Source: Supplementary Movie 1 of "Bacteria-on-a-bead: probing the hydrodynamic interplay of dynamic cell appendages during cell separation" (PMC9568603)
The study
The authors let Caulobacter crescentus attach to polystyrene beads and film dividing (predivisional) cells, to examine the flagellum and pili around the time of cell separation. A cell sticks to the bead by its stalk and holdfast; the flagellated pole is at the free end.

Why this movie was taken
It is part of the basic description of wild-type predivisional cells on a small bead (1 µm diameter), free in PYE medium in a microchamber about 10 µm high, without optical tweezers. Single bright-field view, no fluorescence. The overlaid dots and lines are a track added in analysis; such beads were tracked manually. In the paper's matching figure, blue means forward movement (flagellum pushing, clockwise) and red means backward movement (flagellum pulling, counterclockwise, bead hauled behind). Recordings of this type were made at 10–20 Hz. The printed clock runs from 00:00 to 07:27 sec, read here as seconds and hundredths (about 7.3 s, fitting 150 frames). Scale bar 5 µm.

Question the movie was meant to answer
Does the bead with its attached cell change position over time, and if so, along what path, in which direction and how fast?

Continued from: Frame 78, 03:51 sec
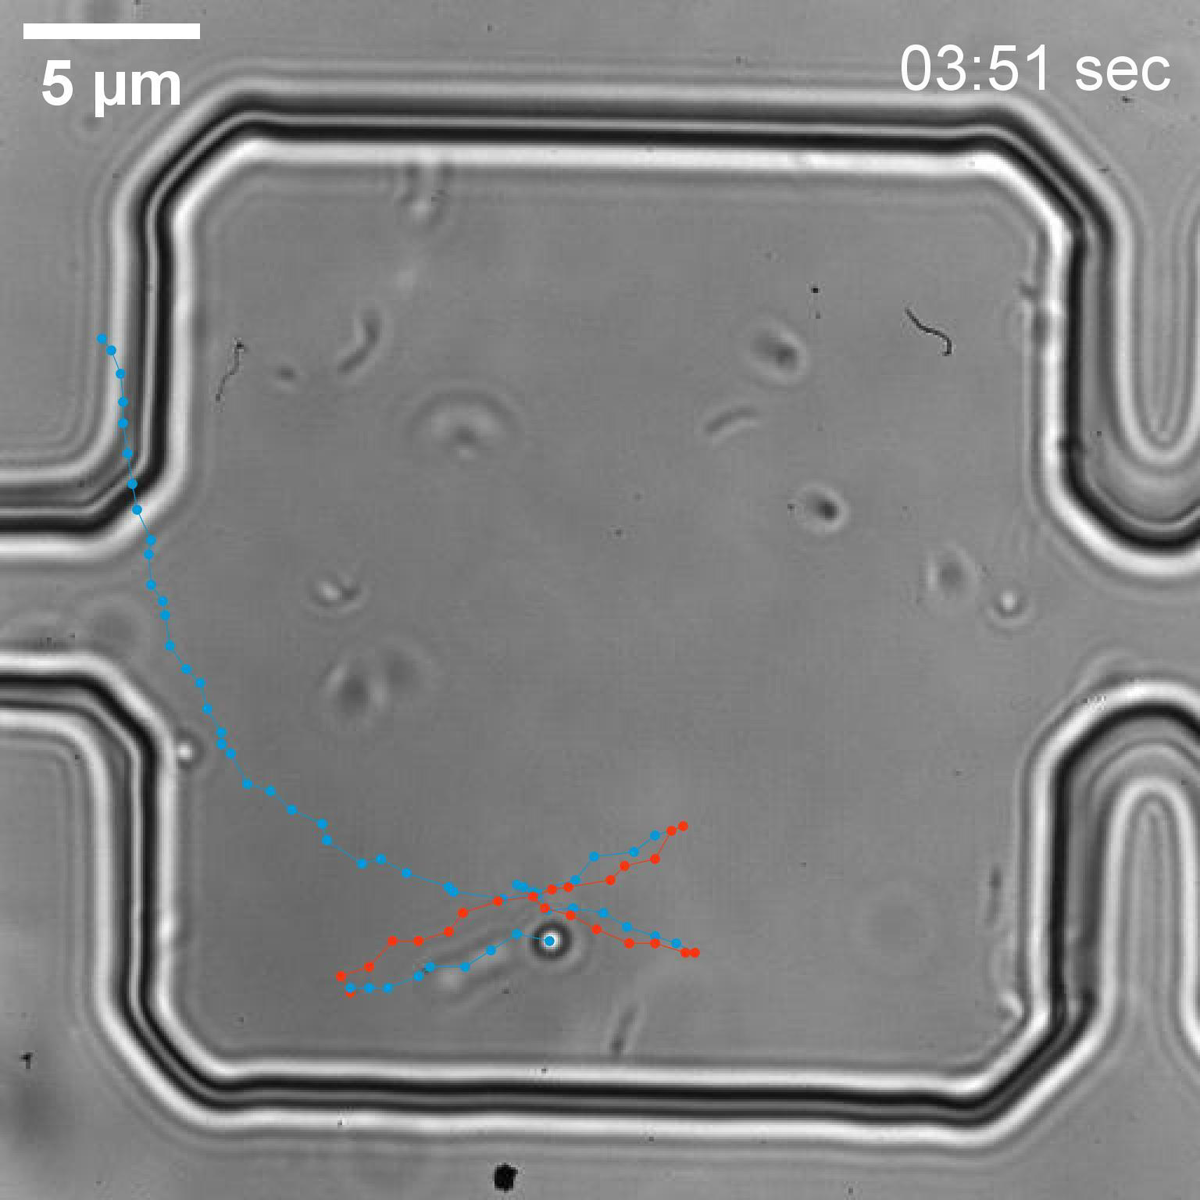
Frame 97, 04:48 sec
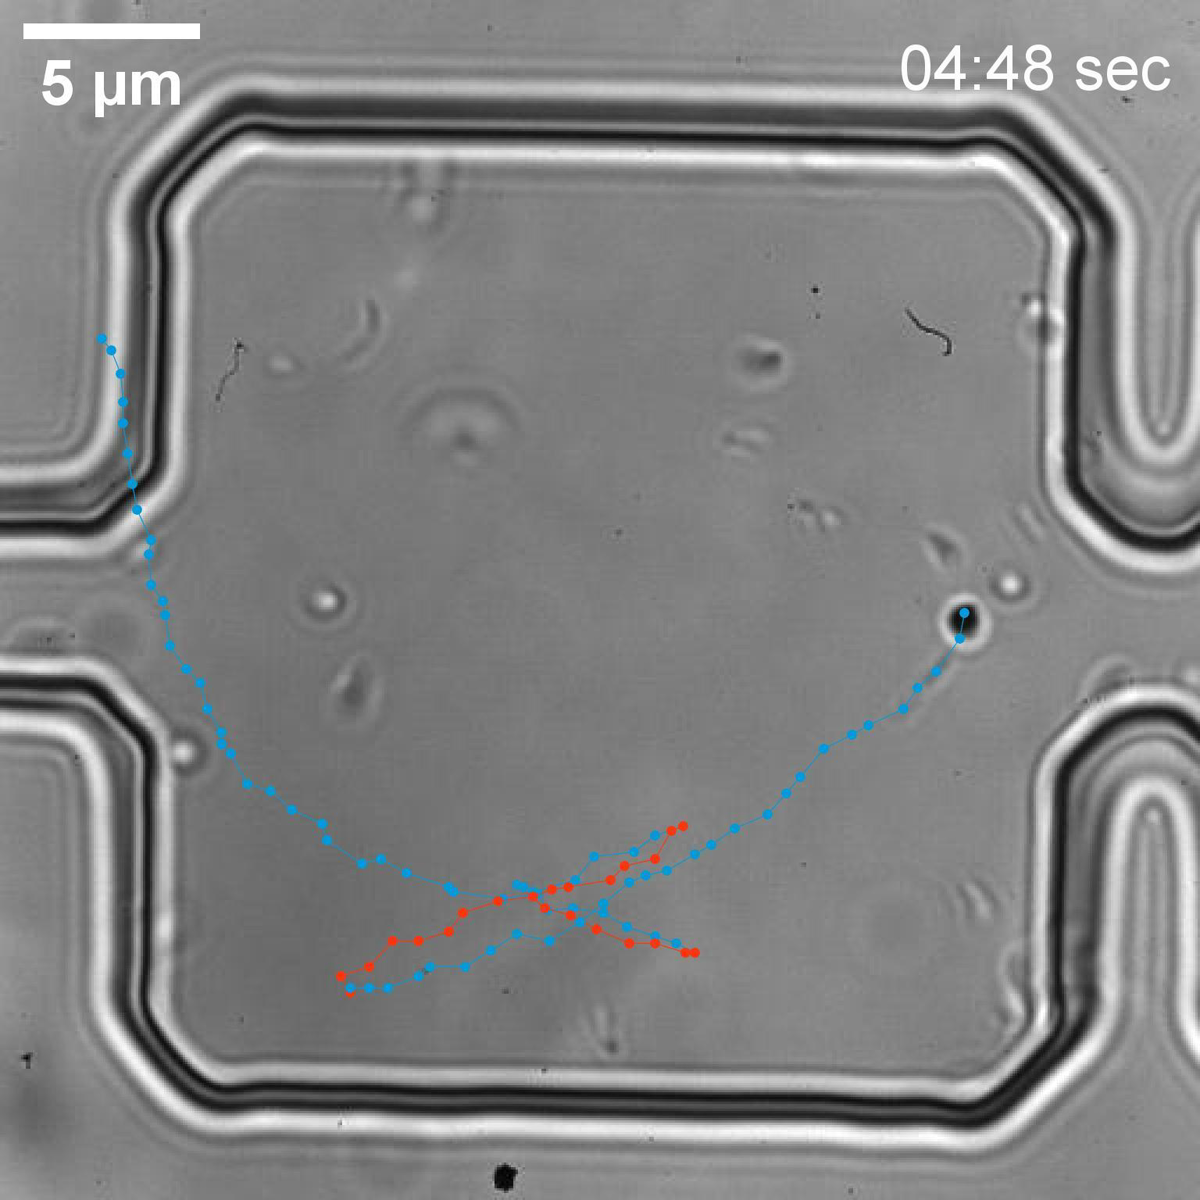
The flagellum probably keeps pushing without a switch. The bead and its cell travel about 15 µm in 0.95 s, roughly 16 µm/s, with the cell trailing wherever it can be seen. This long, steady run leaves the crossed reversal tracks behind and nears the chamber's opposite opening; the odd step in my last note was wobble.

The path bends in the same sense as the first long run, but unevenly, with shallower and steeper stretches about 25° apart. The two-lobed body again kinks at its probable constriction, by roughly 10–30°, first to one side and then the other in most successive frames. It did so while pulling too, so the kinked cell probably rolls against the filament in both swimming modes, which would make the pair wobble. Whether the whole cell rolls with the bead, or the flagellated half partly turns or flexes at a softened division site, cannot be told.

The bead changes progressively from a bright centre to a dark one with a bright halo while the walls stay unchanged, so the pair probably swims through the focal plane. Such climbing or sinking argues against drag from a single floor or ceiling explaining the whole curve. Nearby resident cells tilt or wobble but stay put, giving no sign of flow.

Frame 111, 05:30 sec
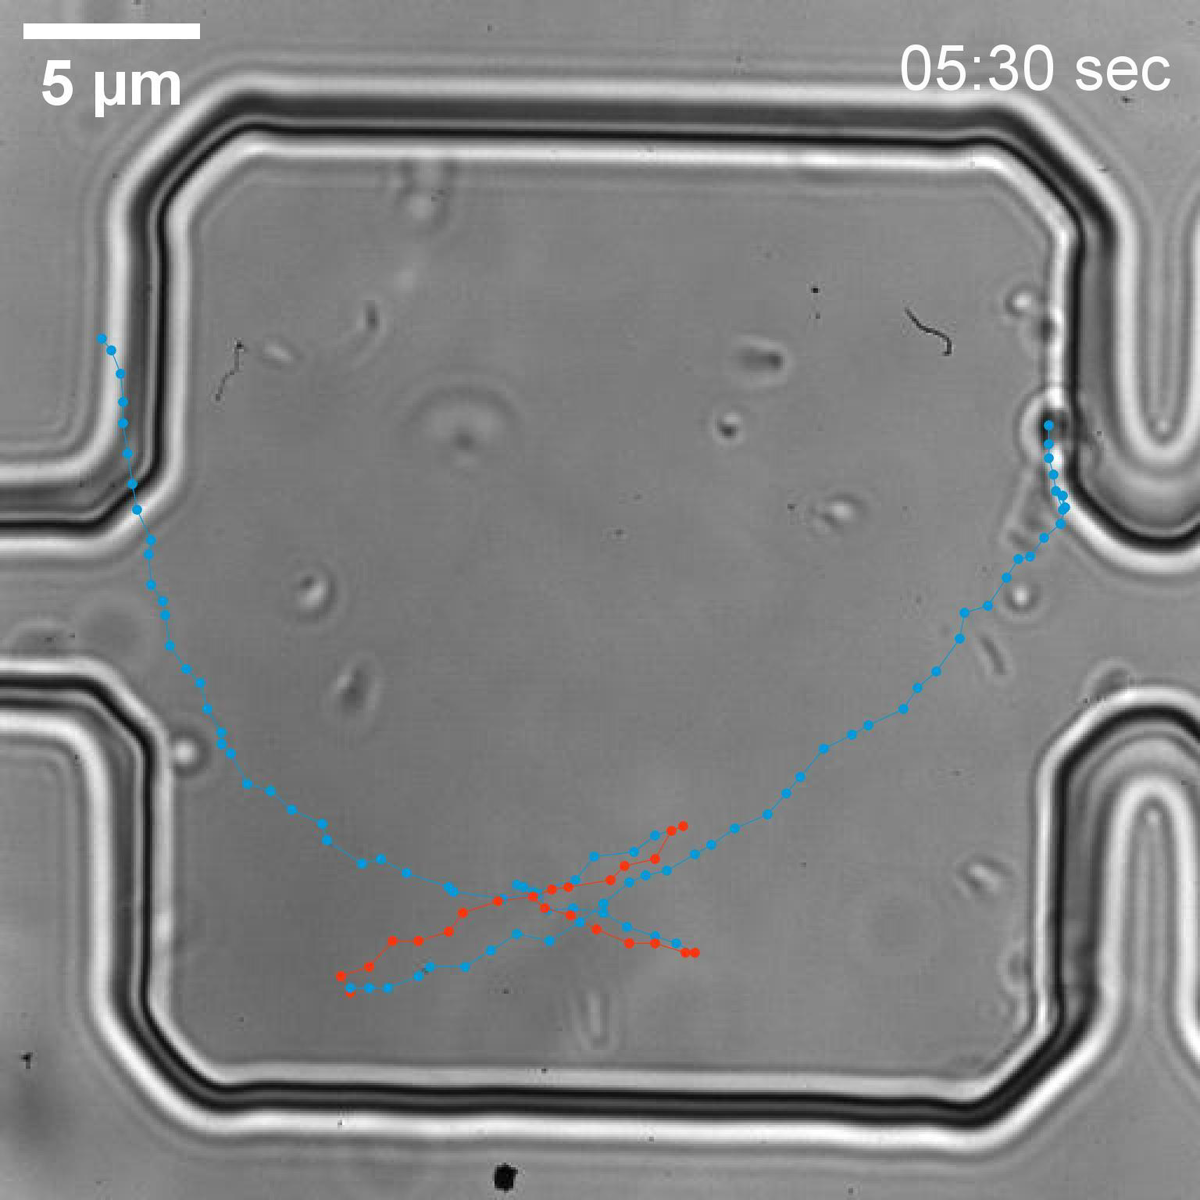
The flagellum probably keeps pushing, but a chamber wall now redirects its thrust. The bead first covers about 3.7 µm in 0.3 s, roughly 12 µm/s, and reaches the wall just inside the opening's bevelled corner. It then creeps only a few tenths of a micrometre over about 0.1 s before sliding along the wall, away from the opening, at up to about 9 µm/s.

The faint cell body stays behind the bead, so this stall is not a motor reversal. The body swings from about 45° to steeper but still slants away from the wall. Part of the thrust therefore probably presses the bead against the wall, while the rest moves it along. Wall drag, and perhaps contact, would explain the reduced speed without a weaker motor.

A nearby elongated cell that had stayed put departs in nearly the opposite direction at about 8 µm/s, probably swimming. Other residents only tilt or wobble, arguing against bulk flow.

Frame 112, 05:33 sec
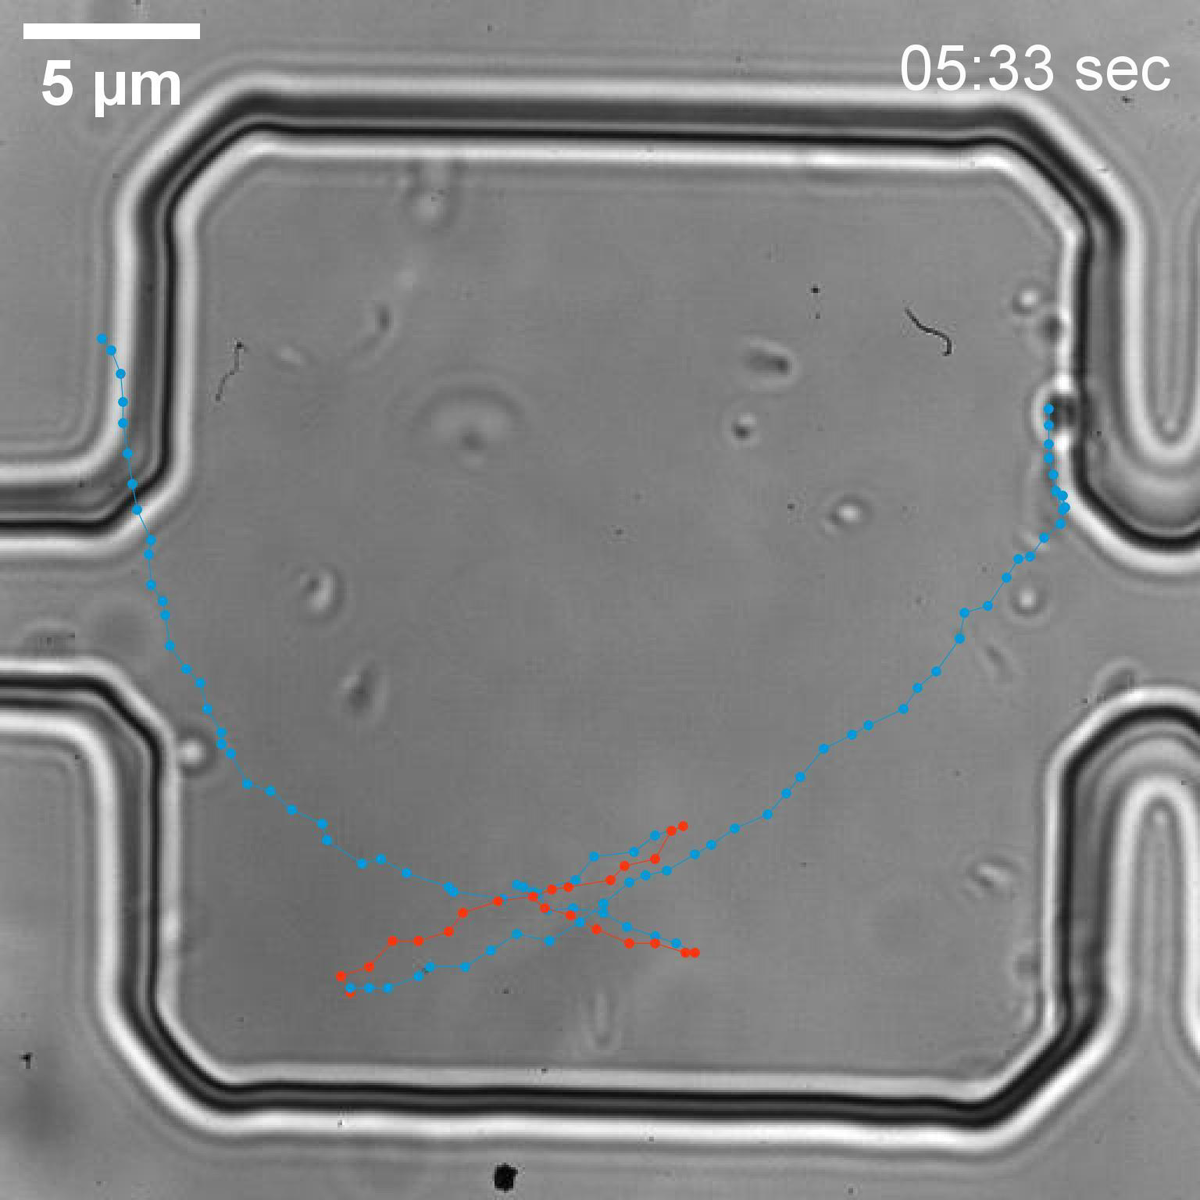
The flagellum probably keeps pushing, and the wall is now lining the cell up with itself. Once the sideways shift shared by the walls and resident cells is removed, the bead slides about 0.4 µm along the wall in 0.05 s. That is roughly 8–9 µm/s, similar to its last sliding step and still well below its open-chamber average.

The faint body still trails, but now appears nearly parallel to the wall rather than slanting away from it. With the bead held at the wall, off-axis thrust from the free pole could exert a torque that swings the body into line, with wall drag assisting. Better alignment would direct more thrust along the wall, yet the speed has not clearly risen, so near-wall drag probably limits it. Ordinary body wobble remains possible after one frame.

The elongated cell I called a probable swimmer hardly moves relative to the walls, so its swimming now looks less certain.

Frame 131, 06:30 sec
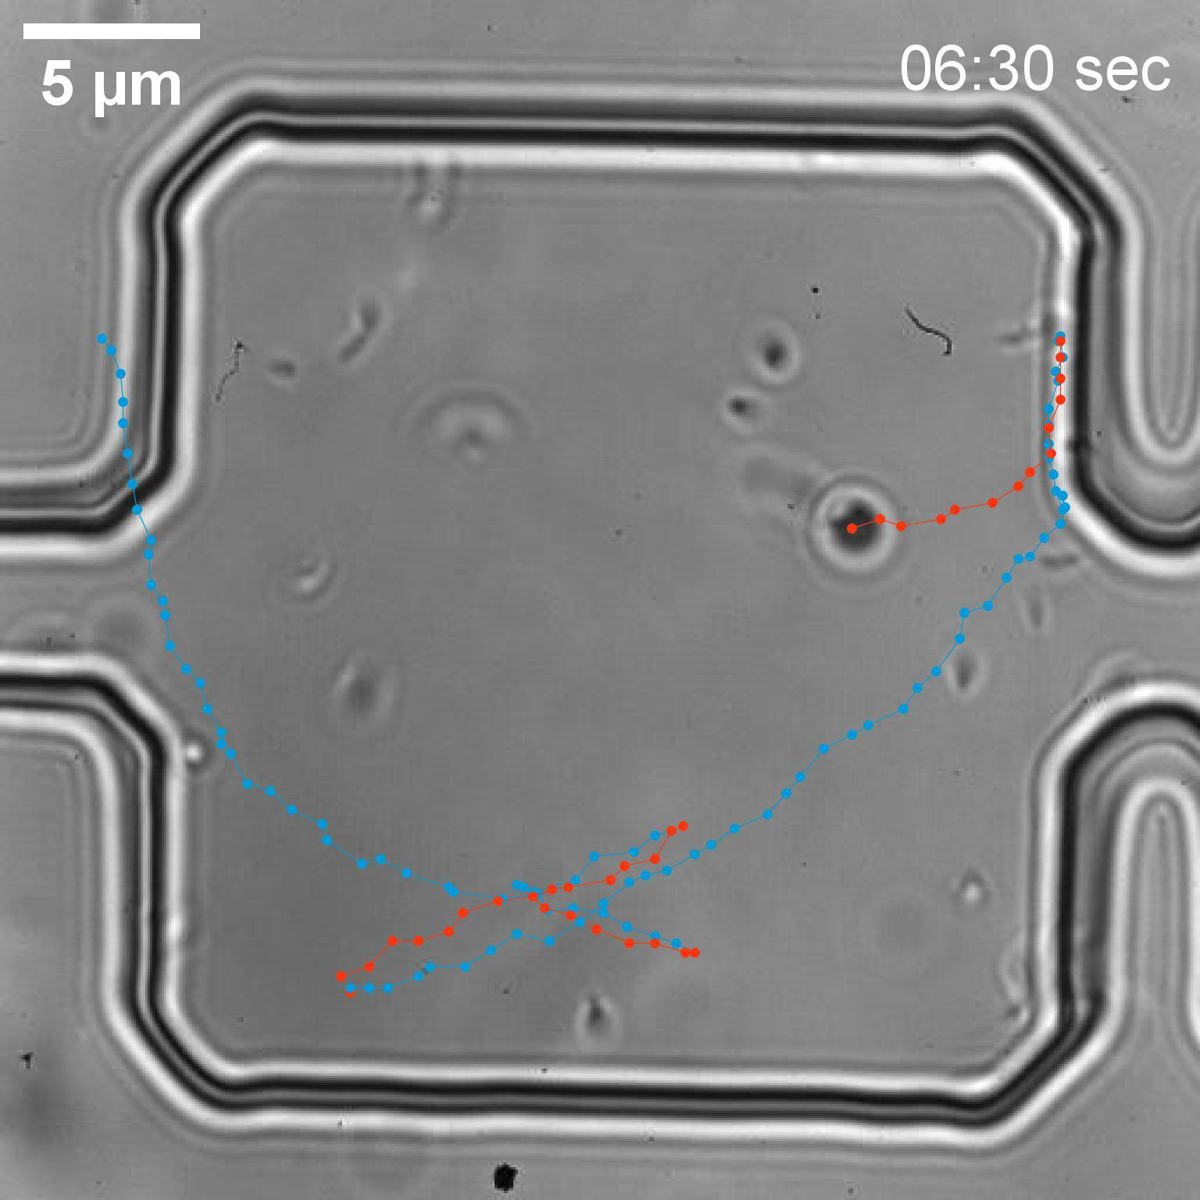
The flagellum probably switches from pushing to pulling, freeing the bead from the wall. The bead first slides another 2 µm forward, its cell still lying almost flat along the wall, and slows almost to a stop beside a small cell lodged there. It then backs along the wall for about 3 µm and curves into the chamber, covering roughly 9.5 µm at about 15 µm/s. Contact may have caused the slowdown, but earlier reversals in open water show that it is not needed for a motor switch.

The cell body now leads, as pulling requires. It stays nearly parallel to the wall as the bead starts back, then swings to some 40° from the wall before the bead leaves. Even while still at the wall, the hauled bead reaches about 13 µm/s, against 9 µm/s when pushed, consistent with pulling from the free pole drawing the bead off the surface that pushing had pressed it against. By the end the body has swung about 100° in 0.6 s and the path curves the same way, less sharply, perhaps through off-axis thrust and uneven wall drag. The pair passes over a resident cell without slowing, so the two probably lie at different depths.

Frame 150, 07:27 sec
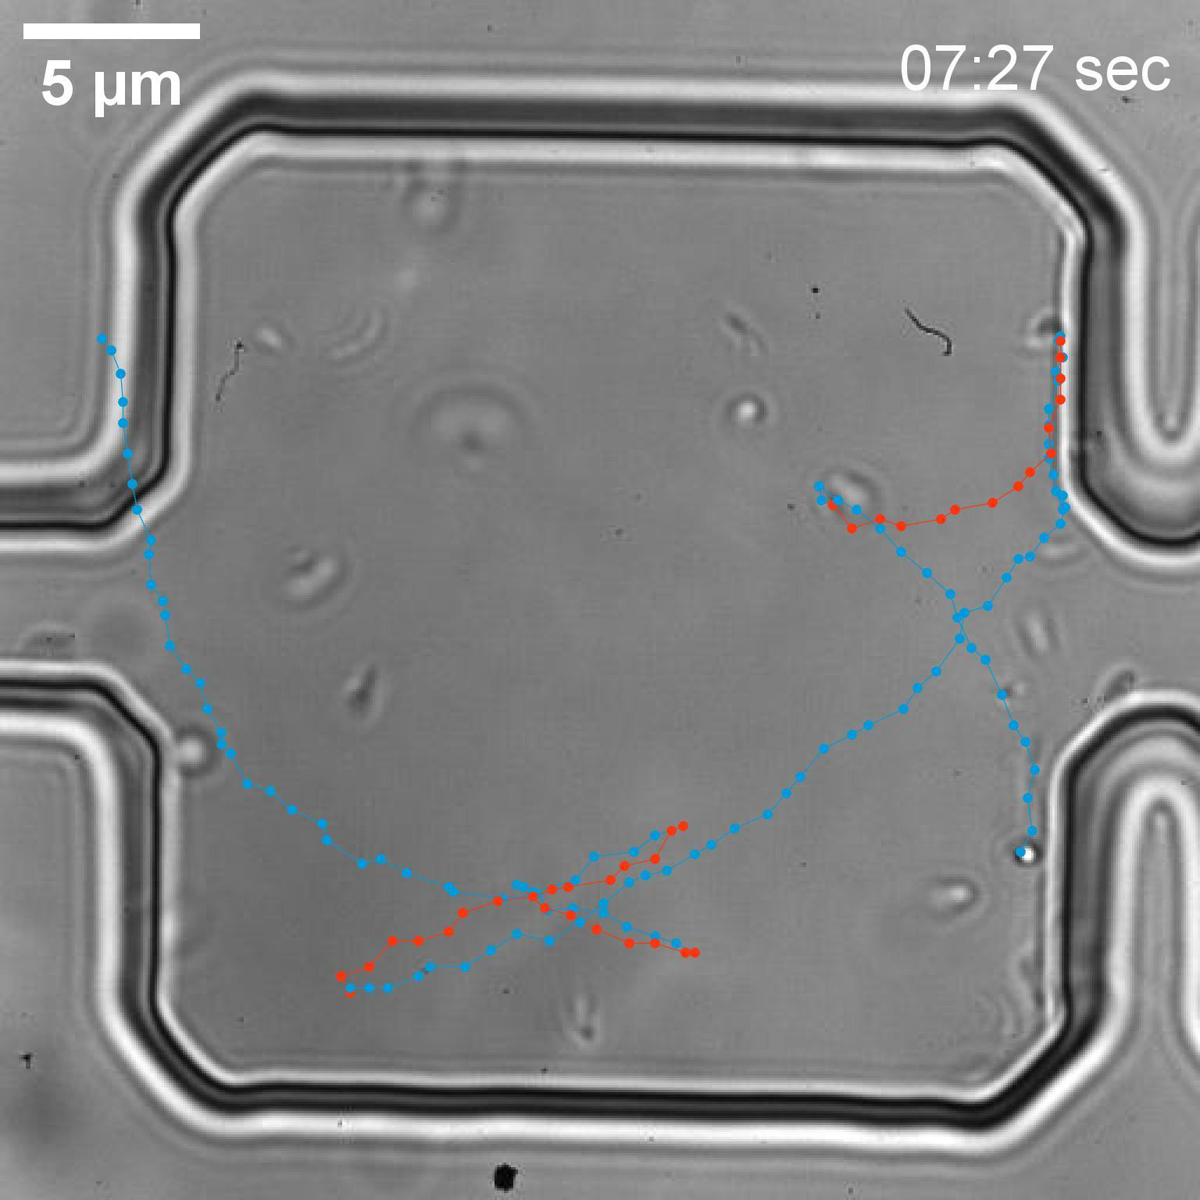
The flagellum probably switches from pulling back to pushing. The pair creeps less than 2 µm further backward, nearly stops for about 0.1 s, then covers roughly 12.5 µm in 0.8 s, or 16 µm/s. The cell trails wherever it is visible. The new course starts along the slant the body had already reached while pulling, so this switch shows little flick; of three such switches, only the first turned sharply.

The path then bends about 50°, with the body following, crosses the opening's mouth and ends nearly parallel to the side wall, about 1 µm away. Rotational diffusion or hydrodynamic steering near the wall could explain this. The bead changes from dark to bright after the walls' focus settles, so the pair probably changes depth.

A cell left near the switch site is probably the resident passed over earlier, not a released daughter. No separation is visible: six probable motor switches suggest that the flagellum works, and reverses, before division finishes.

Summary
A predivisional Caulobacter cell, held to a free bead by its holdfast, probably uses the flagellum at its opposite pole to move the bead. Pushing puts the bead in front, whereas pulling hauls it behind the cell. The flagellum probably pushed from 00:00 to about 01:55, taking the pair off the side wall in a long arc. It then pulled until about 02:18 (nearly retracing its path), pushed briefly on a new course, and pulled again until about 03:25. The longest push, about 2.4 s, crossed the chamber; the wall stalled and redirected it from about 05:10. Pulling from about 05:50 then freed the bead and brought it inward by 06:30. After a final switch, pushing carried it past the opening to near the side wall by 07:27. The holdfast bond survived all six probable switches. Where it is sharp enough, the body shows two lobes meeting at a probable division constriction, and the kink there flips side almost every frame in both pulling and pushing, as a rolling, bent cell would. Diffusion explains small wobble better than it explains these sustained runs. No cell separation was visible.

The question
Yes. The movie clearly shows that the bead changes position, and by what path and how fast. Its path totals roughly 95–100 µm in about 7.4 s, ending about 29 µm from the start after correcting for field drift. Open-water speed averages about 15–16 µm/s in both directions, falling to about 9 µm/s when the bead is pushed along the wall. The frames at 00:39, 02:18, 03:51 and 07:27 show the arc, reversals and crossing.

The swimming mode is answered only partly. The cell trails during forward runs (03:51) and leads during backward ones (02:18), but it is often blurred, and neither filament nor motor rotation is visible. Depth is unmeasured. The probable constriction suggests advanced division, but its exact stage, and whether one half turns against the other, cannot be read at 20 Hz.

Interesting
1. Of three backward-to-forward switches, only one (about 02:24) turned the path sharply, by about 40°; the others nearly retraced. Free swarmers flick by roughly a right angle [PMC8175578], whereas cell rosettes mostly retrace at both kinds of switch [PMC7568532]. The bead's drag may alter hook buckling or resist turning. The turn is fairly certain, the cause is not. Fluorescent filaments, different bead sizes and hook-stiffness mutants could test this.

2. The bead stalled and slid while the flagellum pushed it along the wall, then left within about 0.3 s of pulling (about 05:10–06:08). Reversals might help attached cells escape surfaces. Confidence is moderate, from one encounter, since hydrodynamics or chance could contribute. Compare escape times in many wall encounters, including mutants locked in one rotation direction.

3. Pushing occupied roughly three-quarters of the movie: pulls lasted about 0.35–0.8 s, while one push lasted about 2.4 s and the first at least 1.9 s. The motor may be biased clockwise before division, perhaps through chemotaxis signalling. Confidence is low with six switches, one push of only 0.3 s and runs cut off at both ends; in swarmers and rosettes the two directions last about equally, near 1 s [PMC7568532]. Measure run times in many cells, with and without chemotaxis genes, alongside a division-stage marker.

